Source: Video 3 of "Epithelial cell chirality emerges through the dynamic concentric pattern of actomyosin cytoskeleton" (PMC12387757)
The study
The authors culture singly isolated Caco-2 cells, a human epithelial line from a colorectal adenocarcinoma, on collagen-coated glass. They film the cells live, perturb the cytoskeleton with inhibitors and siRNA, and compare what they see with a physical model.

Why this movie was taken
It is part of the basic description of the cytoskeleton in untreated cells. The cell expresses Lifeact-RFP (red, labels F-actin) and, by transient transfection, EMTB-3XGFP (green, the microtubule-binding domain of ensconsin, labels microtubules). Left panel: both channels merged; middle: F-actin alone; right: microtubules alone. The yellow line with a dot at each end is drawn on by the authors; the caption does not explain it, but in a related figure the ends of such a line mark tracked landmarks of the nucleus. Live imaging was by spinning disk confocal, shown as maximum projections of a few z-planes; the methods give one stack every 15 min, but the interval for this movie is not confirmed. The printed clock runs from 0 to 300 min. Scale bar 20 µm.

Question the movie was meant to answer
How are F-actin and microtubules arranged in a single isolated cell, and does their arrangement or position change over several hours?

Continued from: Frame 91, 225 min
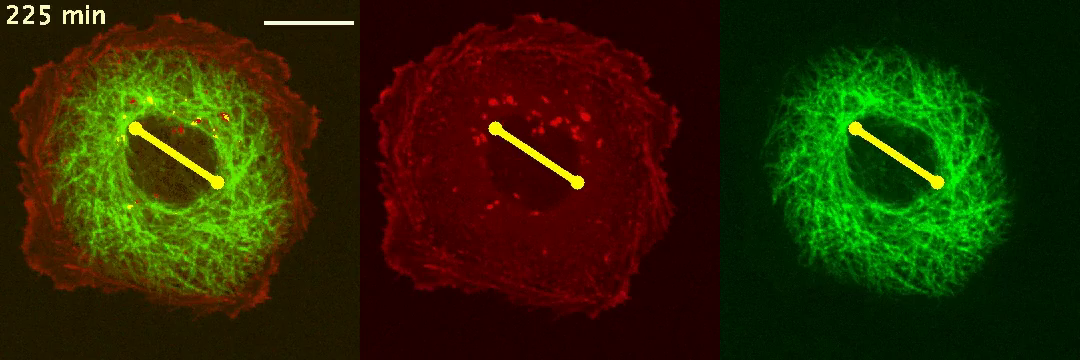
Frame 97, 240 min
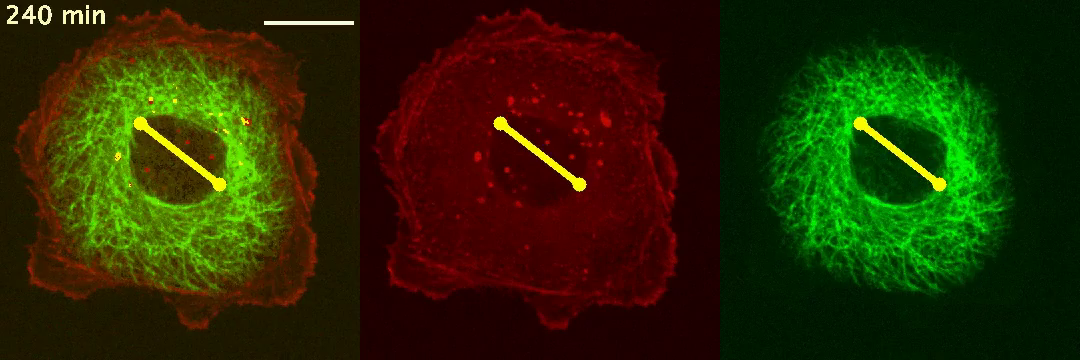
The cell keeps turning its nucleus slowly, a fourth consecutive small step: the landmark line swings about 4-5° clockwise, roughly 200° in all, while its length barely changes and its midpoint shifts about 1 µm. The large Lifeact spot above the nucleus, if correctly matched, again circles more than twice as far. This favours nearby cytoplasm leading a slipping nucleus, although the spot also drifts 1-2 µm outward, so it may be moving along tracks.

The microtubule convergence outside the right nuclear pole becomes a dense band along that nuclear side. Straighter fascicles fan below, trailing counterclockwise. The swirl therefore sharpens again without raising speed.

Lamellipodia fill the lower-right indentation by about 8 µm and push out a small bottom lobe by about 4 µm, while the left and upper-right flanks retract by about 4-5 µm, leaving notches. Thin Lifeact arcs stay just behind much of this changing edge, probably marking where protrusive lamellipodium meets contractile actin. Microtubules stay largely inside them, consistent with actin confining the array.

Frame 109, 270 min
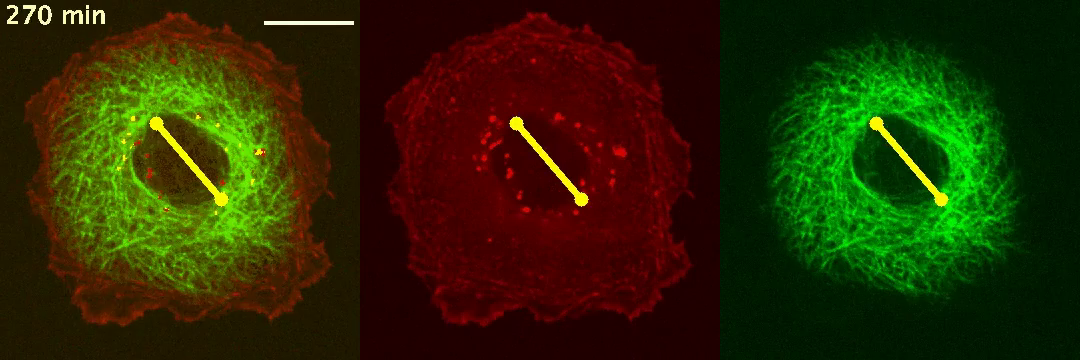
The cell keeps turning its nucleus at the slow, steady pace of the last hour. Over this longer, 30-minute interval the landmark line swings about 12° clockwise in two similar steps of 5-6°, for roughly 210° in all, with unchanged length. Its midpoint drifts about 2.5 µm. The large Lifeact spot, now to the right of the nucleus, circles about 20° with little outward movement if correctly matched. This strengthens the case for cytoplasm leading a slipping nucleus and makes outward transport a weaker explanation, though one spot cannot settle it. Lifeact puncta also gather along the left nuclear border.

The lower margin first pulls in by 5-6 µm on both sides of the small bottom lobe, which widens, then lamellipodia refill the notches by 7-8 µm into one broad front. Microtubules remain several micrometres behind. On the right, the indented flank advances about 5 µm, with oblique Lifeact bundles forming inside it. Below the nucleus, microtubules briefly align into long, nearly tangential fascicles before returning to a mesh, with little effect on speed.

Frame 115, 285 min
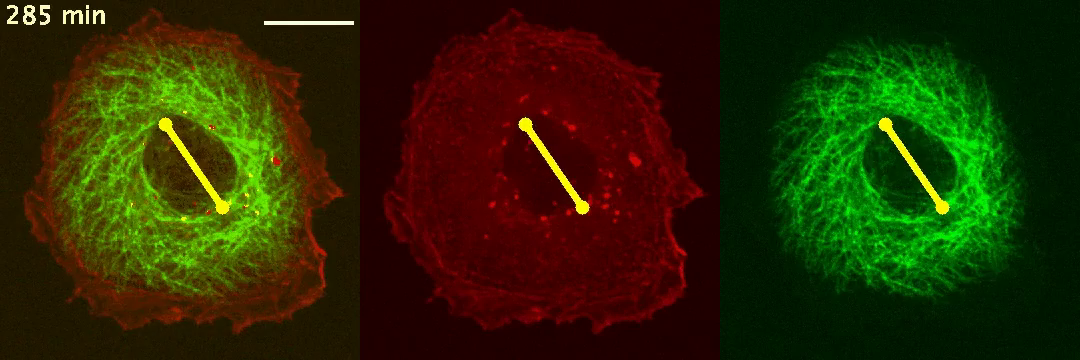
The cell holds its slow turn. The landmark line swings another 5-6° clockwise, roughly 215° in all, with unchanged length and a midpoint shift of about 1.5 µm. The large Lifeact spot to the right of the nucleus, if correctly matched, circles only about 5° and moves about 2 µm outward. It no longer outpaces the nucleus, which weakens the case for steady slip and makes independent transport more plausible. The Lifeact puncta along the left nuclear border largely disappear, so that cluster was short-lived.

Microtubules change from a mesh to a clearer swirl. Long fascicles on the left trail counterclockwise, and a dense band and a curved bundle lie close to the right and lower nuclear sides. Speed again stays the same, so array order does not set it.

Lamellipodia advance about 4-5 µm on the lower-left flank as the upper-left corner pulls in by a similar distance. A pointed lobe extends about 3 µm on the right, and Lifeact brightens along the edge below it, probably as new cortical actin assembles.

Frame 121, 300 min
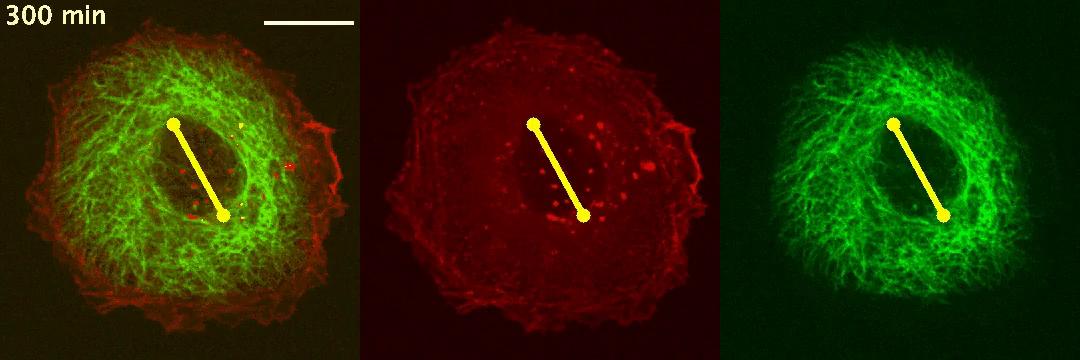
The cell ends the movie still turning its nucleus slowly. The landmark line swings about 6° clockwise and its midpoint shifts about 1.5 µm, for roughly 220° in five hours, over half of it in the first 75 minutes. The large Lifeact spot, if correctly matched, circles only about 1° while moving nearly 2 µm outward from the nucleus. This further weakens the case for cytoplasm steadily leading the nucleus. Several Lifeact puncta now overlie the nuclear area; the projection cannot place them above, below or inside it.

Microtubules lose the long curved bundle below the nucleus and become a more even mesh, though the band along the right nuclear side persists and upper-left fascicles still trail counterclockwise.

Lamellipodia advance about 5 µm on both sides of the right-hand point, building a bright Lifeact edge, while the lower-right corner retracts. The cell becomes rounder, with Lifeact arcs inside much of the rim. Rotation thus outlasts repeated remodelling of both networks; actomyosin torque remains plausible but untested here.

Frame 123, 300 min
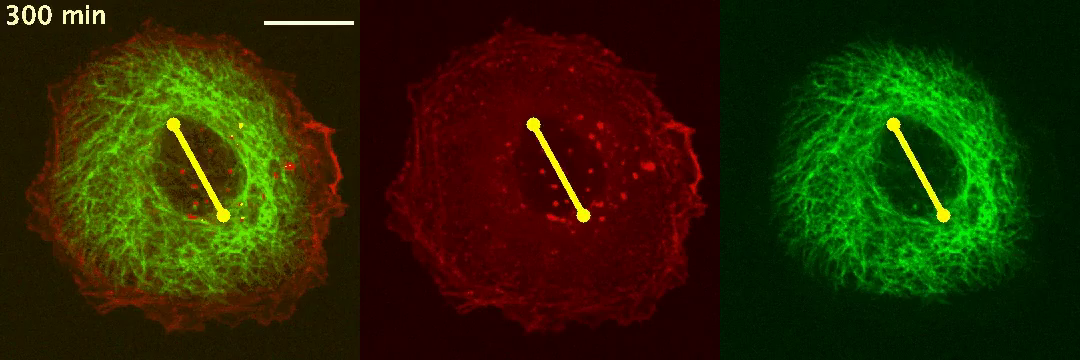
The cell shows no new behaviour here: the clock still reads 300 min, and the nucleus, microtubules and Lifeact arcs are all identical, so this is the last time point held on screen and not a pause in rotation.

Across the five hours, the nucleus turned roughly 220° clockwise as displayed without a clear reversal, fast at first and then slowly. Microtubules kept a ring whose outer ends on balance trailed counterclockwise, and Lifeact arcs repeatedly broke and reformed inside a rim that advanced and retracted locally. The persistent direction, despite this turnover, suggests a built-in handedness. Single cells in the same study's other movies fit that: another untreated nucleus also turns clockwise, one in nocodazole still does, and one in blebbistatin turns slowly and then stalls. Microtubules are therefore probably carried along rather than essential, and tangential actomyosin stress remains my favoured guess for the torque, although this movie does not measure it.

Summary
A single Caco-2 cell keeps two unlike networks in one flat body. Lifeact marks a remodelling rim with oblique or circumferential actin bundles just inside it; EMTB marks a microtubule ring around the nucleus, mostly held inside that rim. From 0 to 300 min the nucleus turned clockwise as displayed by about 220° without clear reversal. It turned 20-25° per 15 min until 75 min, slowed to about 5° by 135 min, recovered to about 10° at 150-180 min, then fell back to 4-6°. One large perinuclear Lifeact spot, probably the same throughout, circled the same way by about 280° and slowed with the nucleus, so central cytoplasm probably turned too, on average somewhat farther. Meanwhile lobes advanced and retracted locally by up to 10 µm, actin arcs broke and reformed, and microtubules alternated between swirl and mesh. The swirl was strongest during fast turning (45 and 75 min), weakest at the near-stall (135 min) and partly recovered by 165 min; this link was loose after 180 min and does not show cause. Tangential actomyosin stress could supply the torque, but myosin, force and flow were not measured here.

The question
The movie clearly answers how the networks are arranged: every frame shows an outer actin zone around a perinuclear microtubule ring, whose outer ends on balance trail counterclockwise at 40-55° to the radius. It also clearly shows change. The landmark line records persistent nuclear rotation, and the nuclear outline turns with it, while local remodelling leaves the overall zoning intact. Rotation of the networks themselves is only partly answered. Spot movements and the microtubule bundle that stayed with a nuclear landmark around 60 min suggest it, but individual filaments cannot be followed across 15 min. This movie cannot reveal the driver. Other single cells from the study help: an untreated nucleus (Video 1) also turned clockwise, about 600° in 7 h; one in nocodazole still turned about 240° clockwise in 5 h; one in blebbistatin turned about 80° in 3 h and then stalled. That favours myosin II over microtubules, with one cell per condition viewed.

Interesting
1. The two networks tilt in opposite senses. Microtubule tips trail counterclockwise, while Lifeact bundles near the rim lie almost tangentially with outer ends more often pointing clockwise, at every time point. This could mean built-in chirality, perhaps from formins: mDia1 depletion suppresses actin chirality in cells on adhesive islands (PMC9922260). The tilts are fairly certain here, their role a guess. Map bundle tilt against flow in many cells, with formins and myosin II perturbed.

2. The nucleus also travelled around a small clockwise loop. Its centre lies 6-7 µm from its start at 165-195 min and returns to within about 3 µm, circling the centre of the microtubule array at 1-3 µm radius. An off-centre nucleus may be carried by swirling cytoplasm. I am fairly sure of the loop, less of the cause. Track the nuclear centroid together with mitochondria or beads.

3. The cell spread from about 62 to 68 µm equivalent diameter while rotation slowed overall. Spreading could flatten the cell and raise drag, or redistribute actomyosin. The widening is certain, the link weak: most slowing came before most spreading, the temporary recovery does not fit simply, and phototoxicity is possible. Compare micropatterned areas, measure height, and reduce light dose.

